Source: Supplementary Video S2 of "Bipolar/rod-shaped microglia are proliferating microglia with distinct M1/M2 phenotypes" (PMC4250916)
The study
The authors culture purified primary microglia from the cerebral cortex of postnatal day 1 to 3 C57BL/6 mice on dishes coated with poly-d-lysine and laminin. Lines are scratched into the coating with a P200 pipette tip before the cells are seeded, and cells in scratched and non-scratched areas are compared.

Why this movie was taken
To follow live microglia during the first hours after seeding on a scratched 35 mm dish. No drug treatment or fluorescent marker is described for it; the frames are a single grey, transmitted-light-type view. Imaging was on a Leica SP5 confocal microscope, stated as one image every 5 min for more than 14 h. The printed clock runs from 00:00:00 to about 14:10:01; the related figure counts from 1.5 h after seeding, so clock zero may not be seeding. No scale bar is printed. The scratch is not labelled in the frames, so its position is unsure. Videos S1 and S2 share one legend; how they differ is not stated.

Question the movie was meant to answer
How do the microglia behave over the first hours after seeding, and does their position relative to the scratched area change?

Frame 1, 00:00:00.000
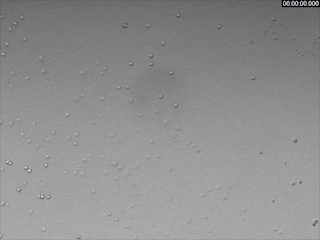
These are primary microglia, the brain's resident macrophages, taken from newborn mouse cortex and now re-establishing themselves on a dish. Isolation strips cells of their attachments and rounds them up. To settle, each must stick to the surface, push out actin-driven lamellipodia, and then polarise so that it can crawl. Poly-d-lysine holds the negatively charged cell surface by charge, while laminin can engage integrins that link the matrix to actin. A pipette-tip scratch removes or disturbs this coating and may also groove the plastic, so cells there could meet different chemistry, topography or both. The movie can test whether cells change shape and redistribute relative to that line. Without labels, it cannot tell us which cue they sense or their activation state.

At clock zero the population is early in adhesion. Nearly all cells are small and round, with no long processes resolved. Some are strongly refractile with sharp dark rims, as expected of tall, weakly spread cells, while many others are faint and probably already flatter, though uneven focus could contribute. Cells are denser on one side of the field and sparse on the other, but no line of cells marks a scratch, so the unevenness may simply reflect seeding. Touching pairs could be clumps or dividing cells; one frame cannot say.

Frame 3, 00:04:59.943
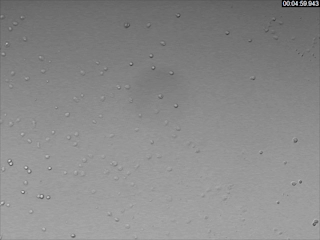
The population is sorting by adhesion strength. Most cells, especially the faint ones, hold their positions, so they already grip the coating, and the field itself has not shifted. A minority of round, refractile cells move instead: one in the sparse upper region travels about two cell diameters, several others move about one diameter or less, and a touching pair swivels around itself. Two diameters in five minutes without a visible leading edge suggests passive rolling or drift of weakly bound cells rather than crawling. Most go in a similar direction, as slow medium flow could produce, but at least one goes the opposite way, so active movement cannot be excluded. Many equally refractile cells stay put, so roundness alone does not mean a cell is loose.

Among the faint cells on the dense side, a couple look more elongated, perhaps early actin-driven spreading, though one interval cannot establish it. No collective movement toward a line is visible, so the scratch remains unlocated.

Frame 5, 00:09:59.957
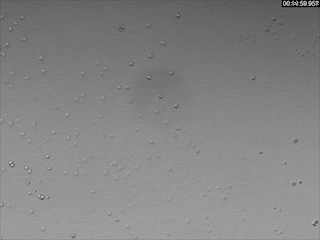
The loosely attached minority keeps moving while most cells, both faint and refractile, hold their places. By 00:10 one refractile cell in the sparse upper region has covered about three diameters, a central one about two, and an upper touching pair and a lower-left cell about one each. Their headings diverge, which weakens my earlier suggestion of one slow medium flow. Local eddies and rolling remain possible, but individual amoeboid crawling, driven by actin and myosin with few stable adhesions, now fits about as well. No leading edge is resolved to decide between them.

The apparent shattering of several mobile cells is probably not lysis: the overprinted clock shows that two successive images, 00:10 and 00:15, are mixed here, so moving cells appear twice while stationary ones remain whole.

On the dense side, a faint cell above the lower-left mover becomes sharply refractile almost in place. Rounding up, by contraction with partial release, would do this, so faintness at this stage is not a final state. Other faint cells show no clear further spreading, and the scattered headings reveal no attraction to a scratch.

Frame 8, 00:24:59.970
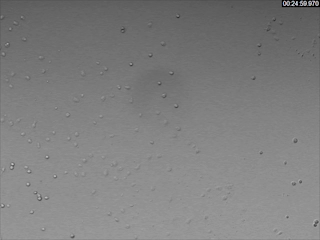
Two populations are diverging: anchored cells are beginning to change shape, while weakly held cells still slide over the surface. Several faint cells on the dense side have become more oval or elongated without leaving their spots, as early actin-driven spreading would produce. The change is small, but it supports my hint of elongation from the first intervals.

The mobile cells reappear as whole, round cells, confirming that they had not lysed. The upper pair, the central cell, and cells at lower left and lower right all move roughly toward the lower right, mostly one to two diameters per image. This shared heading restores slow flow or convection as a likely cause, so I leaned too far toward crawling last time. The central cell slows, perhaps gaining grip, whereas the lower-left cell barely moves and then speeds up, perhaps as a weak contact gives way. Refractile neighbours stay fixed, so adhesion strength probably sets who moves.

No cells gather along a line, so a response to the scratch is still not evident.

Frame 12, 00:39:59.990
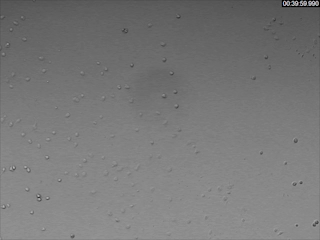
The loosely attached microglia keep sliding over the surface while their neighbours stay gripped. The two central movers, the upper pair and the lower-right cell each travel roughly three to four diameters toward the lower right and stay round, with no visible leading edge. This persistent shared heading, in well-separated cells, still favours rolling or dragging by slow convection. Their paths are not identical, though: one central cell veers downward while the other levels off, and the upper pair starts slowly and then speeds up. Intermittent adhesion, local eddies or some active crawling could each add that variation. The central cell I thought was gaining grip did not stop.

Mobile cells on the dense side shift only about a diameter. There, one touching pair swivels, and a small round cell appears to join an adjacent clump, probably through cell-cell stickiness.

Anchored cells hold their spots, and their outlines change too little to count as clear further spreading. Drift into sparse territory is not yet evidence of a response to the scratch.

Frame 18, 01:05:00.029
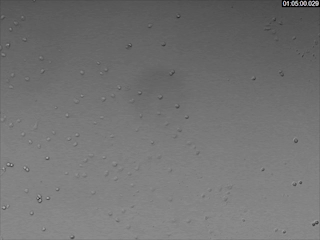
The anchored microglia begin to lose their tall profile one by one, while the mobile ones collide and stick. Beside a round neighbour left of centre, one refractile cell stays round, then within about one image becomes a faint disc only slightly wider than before, and remains so. A tall cell flattening over fresh adhesions could look like this, but so could a cell whose membrane gives way and which loses its dense contents; nothing here separates them. On the dense side, a faint cell stretches into a tapered shape, perhaps the first sign of polarity.

Two meetings leave touching pairs: one mover stops against a stationary cell near the centre, and another pair forms in the sparse upper right and then drifts on together. Cell-cell adhesion probably holds them, and this shows that some pairs form by collision rather than division.

Most travellers head downward, two central ones by about five to six diameters, still favouring flow. A central neighbour shifts slightly the opposite way and a lower-left pair moves upward, so flow is not the whole explanation. No line-like arrangement marks the scratch.

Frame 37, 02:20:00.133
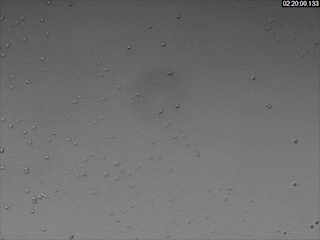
More tall microglia turn faint in place, while others change shape actively. On the dense side, one cell stays tall and refractile until about 01:55, then within roughly ten minutes becomes a faint disc in the same place, barely wider than the tall cell was. Spreading over new adhesions or loss of the cell's dense contents could explain it, and the small gain in width makes spreading the weaker case. Another grows into a ragged crescent with short arms. In the sparse lower right, a round cell slides about seven diameters, stops by about 01:40 and then turns faint.

Contraction also occurs: a faint dense-side cell puts out fine spikes around 01:45 and becomes compact and refractile, probably through actomyosin tension or partial release. The lower-left clump opens into a chain as one member elongates, so its cell-cell contacts are rearranging.

The upper-right pair drifts down, then doubles back, which weakens my case for steady flow, though changing currents remain possible. Fresh round cells enter at upper left, but no cells line up along a scratch.

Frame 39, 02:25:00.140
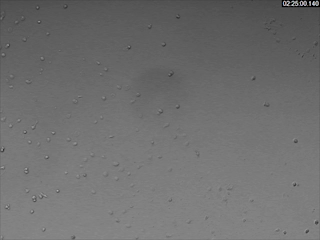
The microglia are probing the surface in both directions, extending and retracting within a single image, so spreading at this stage is still reversible. On the dense side, the tapered cell now carries a thin process tipped away from its body, as local actin-driven protrusion would give, while the crescent cell pulls in its short arms and becomes a compact oval. In the sparse lower centre, a faint, flat cell turns compact and refractile without leaving its spot. Actomyosin contraction with partial loss of adhesion would explain both retractions; rounding before division is possible for the second, but one image cannot tell. Its neighbours do not brighten with it, which argues against a general focus change.

Loosely held cells keep moving: three round cells at upper left travel down and leftward by different amounts, and a lower-right cell moves away from a neighbour that stays fixed. Two pairs swivel while still joined. Most cells hold position, and none align along a scratch.

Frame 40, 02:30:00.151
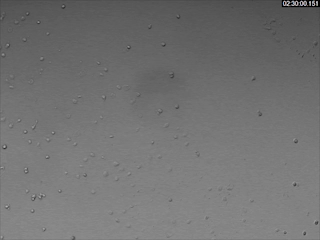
The microglia keep changing shape within single images, and one protrusion now outlasts an image. On the dense side, the tapered cell keeps its thin process, now with a small swelling at the tip, so the process is probably held there for the moment. In the lower-left chain, the member that had stretched into slender arms pulls them in and becomes compact while still touching its neighbours, probably through actomyosin contraction after weak tip adhesions failed.

Farther up the dense side, the former crescent cell, which had just contracted to a compact oval, becomes a faint, smooth ring almost in place. Going from ragged arms to an oval to a ring in ten minutes, it seems to contract before it fades. Abrupt loss of its dense contents, as in lytic death, fits this order at least as well as renewed spreading. The neighbours do not all fade with it, so a general focus change is unlikely.

Loosely held cells still wander: the isolated right-hand pair moves down and leftward while turning but stays joined, and an upper-left cell shifts two to three diameters in a similar direction. Most cells remain anchored, with no alignment that would reveal the scratch.

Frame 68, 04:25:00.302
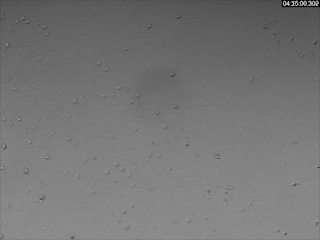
Tall microglia now turn faint in numbers, each on its own schedule and usually within one image. On the sparse side, a refractile cell stays sharp through 02:45 and is faint in place by 02:50. An upper-central cell loses its contrast around 03:05, and an isolated right-hand cell between 04:10 and 04:15. None recovers in this interval. Staggered timing argues against drifting focus, but the faint bodies are smooth and at most about half as wide again, with no ruffling edge. Lytic death, in which a cell swells and loses its dense contents, fits this at least as well as spreading.

Contraction precedes several of these fades. The tapered cell withdraws its process, is round and refractile by 02:55 and a faint ring by 03:00, so its polarity did not last; a dense-side neighbour brightens and then becomes a smooth ring by 03:05. An upper-central cell stays round until about 03:30 and then fades beside a partner that was already faint, so their joint elongated outline is a pair and not a polarising cell.

Faint lower-right cells turn refractile again, one only transiently. The right-hand pair travels roughly a dozen diameters down and leftward, still joined. The lower-left chain has drawn back into a compact clump. No alignment marks the scratch.

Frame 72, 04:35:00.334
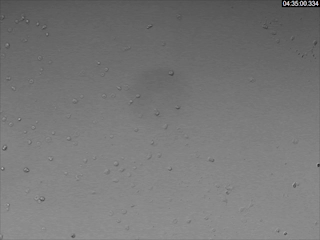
The microglia keep fading one by one, at least two in this interval. In the sparse lower right, a tall, refractile cell becomes ragged and then faint, almost in place, by about 04:25. Near the top, an isolated cell stays refractile until 04:30 and is a faint, smooth ring at 04:35, roughly half as wide again. Neighbours do not fade with them, so a focus change is unlikely. Flattening or sudden loss of dense contents could each do this, and a ring without a protruding edge does not favour active spreading. Other cells still contract: a faint cell below the centre turns round and refractile.

The travelling pair now nearly stops after its last small steps, still joined. Loose cells elsewhere move about a diameter at most, so gaining grip is plausible, but weaker flow is not excluded.

In the lower right, an elongated cell grows toward its flat neighbour, and by 04:35 they appear joined by a thin process. This is probably exploratory protrusion, since nothing here shows attraction. No alignment marks the scratch.

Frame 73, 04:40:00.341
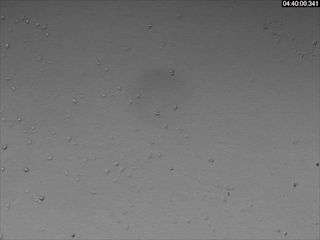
The microglia are mostly holding position while reshaping their edges, and little net movement results. The isolated cell near the top is still a faint ring, so its change lasts beyond one image. Its outline is smooth and unchanged, which suits either a settled flat cell or a dead one. In the upper right, another cell loses much of its refractility in place and may be following, but this needs another image.

The thin bridge between the elongated cell and its flat neighbour in the lower right is no longer clear, although both bodies stay put. The process may have retracted or thinned below what this view resolves, so I should not treat that join as a stable contact. Nearby, a compact cell beside a flat one goes from round to two-lobed. Contraction or a shifting touching pair could explain this; division is not established.

The former travelling pair barely moves, and a central cell shifts about half a diameter, so motion remains low. No alignment marks the scratch.

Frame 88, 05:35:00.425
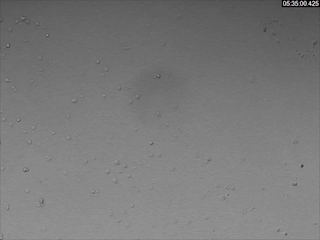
Permanent fading outpaces recovery over this hour. Near the top, an isolated refractile cell turns faint in place by about 05:00. Near the centre, one cell becomes a smooth ring with a central spot by 05:05, and its neighbour stays ragged and refractile until 05:15 and fades by 05:25. A spot inside a ring could be a nucleus left visible once the surrounding cytoplasm is less dense. That would fit membrane rupture, but a flat spread cell could also show its nucleus.

Other cells are clearly active. At the upper right edge, a refractile cell reaches a thin process about four diameters long toward a patch of dark granules by 04:50, then its link breaks up and shortens. In the lower right, the elongated cell shows short branches. A faint cell below the centre turns refractile around 05:05 to 05:15, then fades again. The upper-right cell I thought might be flattening becomes refractile again and fades only at 05:35, so my earlier call was premature. A dense-side oval narrows and separates into two compact bodies; division, a pinched-off bleb or a rearranged pair could explain this.

A right-edge cell and an upper-central pair shift leftward, about three diameters each, with no cells aligning along a scratch.

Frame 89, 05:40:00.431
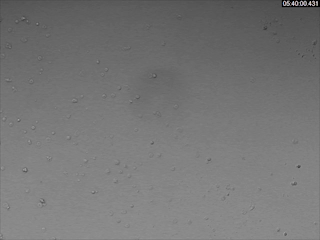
The microglia are still testing their grip, and protrusions remain short-lived. In the lower right, the elongated cell pulls in most of its short branches and becomes a compact spindle beside its flat neighbour. Actomyosin contraction after weak tip adhesions let go is a likely cause, so those branches were exploratory and had not become stable arms.

On the dense side, near the top, a small refractile cell becomes a faint, broader disc in place, while nearby refractile cells stay unchanged. Rapid spreading or sudden loss of its dense contents would both look like this in one image. Below it, a compact cell turns broader and ragged, as local protrusion would produce. The upper-right cell that had just faded remains faint, so its change now spans two images.

The right-edge cell and the upper-central pair each continue leftward by about a diameter. One member of that pair is already faint yet moves with its partner, so a faint cell is not always an anchored one. Slow crawling or weak flow could explain the motion, because no leading edge is resolved. Most other cells hold position, and none align along a scratch.

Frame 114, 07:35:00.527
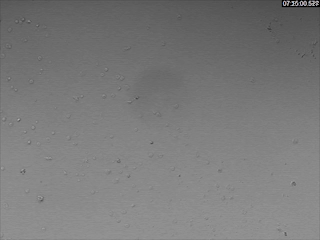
Travelling microglia show that fading and anchoring are separate events. Both members of the upper-central pair are pale rings by 06:10, and they still slide about three more diameters leftward before stopping near 06:35. A cell that spread by gripping the coating should not glide on like this, so here the loss of refractility more probably reflects loss of dense contents, as in membrane rupture, with passive drift. The right-edge cell goes the same way for over seventeen diameters at an almost even pace until about 07:05 and has nearly stopped when the interval ends. With no leading edge resolved, the shared heading suits slow flow. A refractile pair near its path only swivels, probably because it is better attached.

Others fade in place. The lower-right elongated cell contracts to a ragged, compact refractile body by 05:50 to 06:00, then is a small faint remnant by 06:10; contraction followed by collapse resembles dying more than spreading. Near the centre, two neighbours are linked by a thin process, possibly exploratory, and remain active. A faint lower-central cell turns refractile around 06:35 to 06:45 and fades again, and the lower-left clump tightens. Still no alignment marks the scratch.

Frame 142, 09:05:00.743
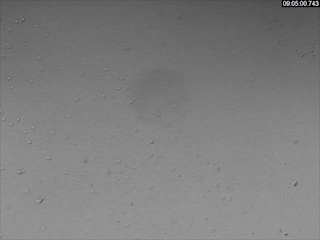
The microglia now stay largely where they are, and a shrinking number reshape. The former right-edge traveller stays within half a diameter throughout, so it has come to rest, whether by gaining grip or because the flow has weakened.

Near the centre, the two cells linked by a thin process draw together by about 08:10 and remain close. A shortening process under actomyosin tension could reel them in, so the link may be a working adhesion rather than only exploratory, though independent crawling is possible. These two keep changing outline, which marks them as living.

In the upper right, a refractile cell that had been reshaping fades between about 07:45 and 08:05, and the process-bearing cell at the edge breaks up into faint remnants over the same period; their activity ends in loss of contrast. On the dense side, two cells with slender arms pull them in and become compact. Two lower refractile cells lose their contrast while a ragged neighbour turns compact. The lower-left clump tightens into a ball, then opens, and another pair alternates between compact and two-lobed, as shifting cell-cell contacts would allow. No alignment marks the scratch.

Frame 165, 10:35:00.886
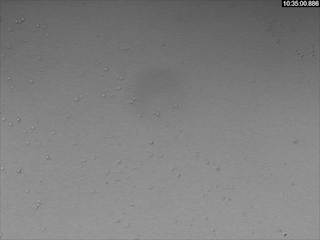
The microglia hardly change position, while more of the remaining tall cells lose their refractility. The refractile lower-right pair, which earlier only swivelled, is compact at 09:20, stretches out at 09:30 and by 09:40 is one small faint body almost in place. That body is no larger than the pair was, so spreading is not shown; collapse with loss of contents fits better, and the second member may lie beneath or have been lost. On the dense side, a refractile cell stays tall through 10:05 and is a smooth, faint disc by 10:20, wider by about a third. Maturing adhesions that finally let it spread, or late membrane failure, could both give a long wait and then a quick change.

The elongated lower-left clump rearranges, standing as a chain around 09:40 to 09:50 and ending as looser, rounder neighbours, so its cell-cell contacts are still shifting. Its neighbouring pair tightens, and an oval dense-side cell becomes compact and ragged, so contraction continues locally. The centrally linked cells stay together, supporting a lasting contact. No redistribution marks the scratch.

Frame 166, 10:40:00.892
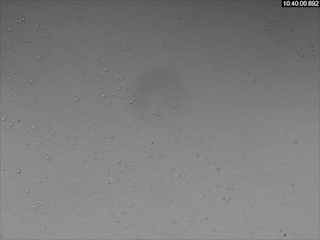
The few active microglia reshape locally while nearly all bodies hold position, so these five minutes bring no new round of migration. On the dense side, a ragged refractile cell goes from compact to a short bar without leaving its spot. Actin pushing one edge outward while its adhesions hold would produce this, but a tall cell tilting or turning could look the same. Nearby, the most refractile pair swivels slightly and stays joined, so its cell-cell contact probably still outweighs its grip on the coating. A faint oval cell now appears two-lobed; uneven spreading or two touching cells are as likely as division, and one image cannot separate them.

The lower-left neighbours keep the looser arrangement they reached earlier, and the recently faded cells remain faint with unchanged outlines. Such stillness suits stably flattened or dead cells alike. I see no clear new fading, and no shift or alignment that would mark the scratch.

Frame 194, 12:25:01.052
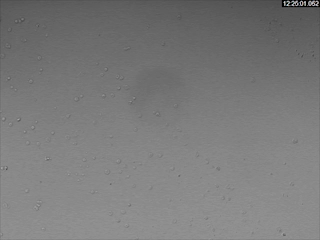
Most microglia remain in place, but a few weakly held ones still travel, even this late. On the dense side, the refractile pair that had only been swivelling slides about three diameters by 11:35, reaches a fainter neighbour and stays beside it. This supports my view that the pair grips the coating poorly. Cell-cell adhesion probably holds it there, though crawling and drift both remain possible causes of the movement.

A refractile cell near the centre stays round through about 11:15, is drawn out into a short streak at 11:25 and is gone by 11:35. Stretching just before disappearing suggests that it was being pulled off its last attachment or breaking up; with no disc left behind, flattening in place is unlikely.

Elsewhere, the lower-left neighbours gather into a tighter row, so their loosening was reversible. The bar-shaped dense-side cell rounds up, then becomes ragged and elongated again in place, as alternating contraction and protrusion would produce, which shows that at least this cell is alive. No alignment or collective shift marks the scratch.

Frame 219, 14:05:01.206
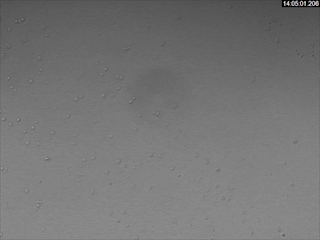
The population is now almost entirely still, and the last tall cells are being lost. On the dense side, a strongly refractile touching pair stays tall and rearranges through 13:20, turns ragged by 13:25, and by 13:45 only small faint bodies remain in nearly the same place. Because the remnants are smaller than the pair was, collapse and loss of contents fit better than late flattening. Other neighbours do not fade abruptly with them, so focus is not the cause.

Below the centre, an isolated small refractile body is gone by 12:45 and leaves no visible disc, so detachment or rapid movement away is the likely reason. An elongated dense-side cell rounds up, while the bar-shaped one stays ragged and keeps changing, and the centrally linked cells stay together and shift shape. These few mark the living minority; most other bodies are smooth and unchanging.

Most bodies hold position, so after 14 hours this field shows no redistribution toward an identifiable scratch. With the scratch unlocated, a response to it cannot be ruled out.

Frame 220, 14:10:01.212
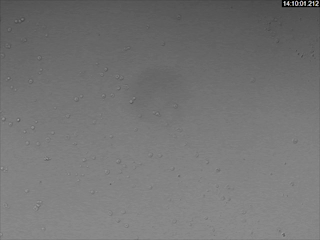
The microglia end the movie almost motionless. In this last interval the clearest change is in the lower right corner, where a refractile cell goes from round to ragged and slightly elongated in place, as local protrusion or a tilting tall cell would look. The bar-shaped dense-side cell remains ragged, and the centrally linked cells stay together, so that contact persists. The rest, mostly small faint rings and discs, show no change that stands out from image noise.

Across the movie, cells first drifted or held on, some protruded and contracted, and most then lost refractility on their own schedules and stopped changing. Stable flattening would leave quiet cells, but spread microglia usually keep ruffling their edges, so many of these smooth bodies are probably dead or dying; without a viability marker this stays a guess. No redistribution toward a scratch became visible, but its unknown position, and possible settling before clock zero, leave that question open here.

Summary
Freshly seeded microglia must grip the coating, then use actin to spread and crawl. At clock zero nearly all were small and round; most already held their places, while weakly held cells slid, often with a shared heading that suits flow. By 01:05 some movers had collided and stuck as pairs. From about 00:45 on, and mostly between 01:00 and 07:00, tall cells turned faint one by one, often between two successive images. Some extended processes, but most pulled them back, and several rounded up and became more refractile just before they faded. Strongly refractile bodies fell from about 45 at the start to about 5 at the end. Long travel dwindled: most bodies changed or moved in the first three hours, but only about 11 of 150 still did in the last three.

The fading should not be read simply as spreading. The faint bodies are smooth rings, at most about one and a half times as wide as before, some with a central spot, and they then stay unchanged for hours. One pair kept drifting after it had turned pale. In other cells, contraction or swelling followed by a sudden loss of cell mass marks death by membrane rupture (PMC6994697). Much of the final quiet is therefore probably lost viability, beside a few clearly living cells; no marker here proves it.

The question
The movie answers this partly. It shows early behaviour: drifting movers at 00:00 to 01:05, short-lived protrusions and staggered fading around 02:15 to 06:10, and an almost inert population after about 09:00. It does not show movement relative to the scratch, because the scratch cannot be located. No band of cells builds up over time beyond what chance gives, and the uneven density present at clock zero persists. The companion Video S1 shows what a response looks like: cells within one diagonal strip rise from about 14 to 25 while the flanking strips thin out from about 20 to 11. Later work describes microglia as attracted to scratch edges on laminin (PMC4917827). Lack of redistribution here is not evidence against that, since the scratch may lie outside this field or the cells may have been too unhealthy to move.

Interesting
First, many cells lose refractility abruptly and in place, such as the sparse-side cell at 02:50 and the isolated top cell at 04:35. I am confident of the change, and I think lytic death is more likely than spreading for the smooth rings. A membrane-impermeant DNA dye plus a live-cell actin label would separate them.

Second, several cells contract, round up and brighten before they fade, as the tapered cell does around 02:55 to 03:00 and the lower-right branched cell does at 05:50 to 06:10. Failed adhesion may lead to death, or dying cells may simply contract. I am fairly sure of the order in these cells, not of the cause. A caspase reporter, with and without reduced illumination, would test this.

Third, the centrally linked cells drew together by about 08:10 and stayed close and active to the end. Cell-cell adhesion, or a process shortening under tension, may hold them; I am moderately sure of the persistence and unsure of the mechanism. Higher-magnification actin imaging with myosin II inhibition would test it.

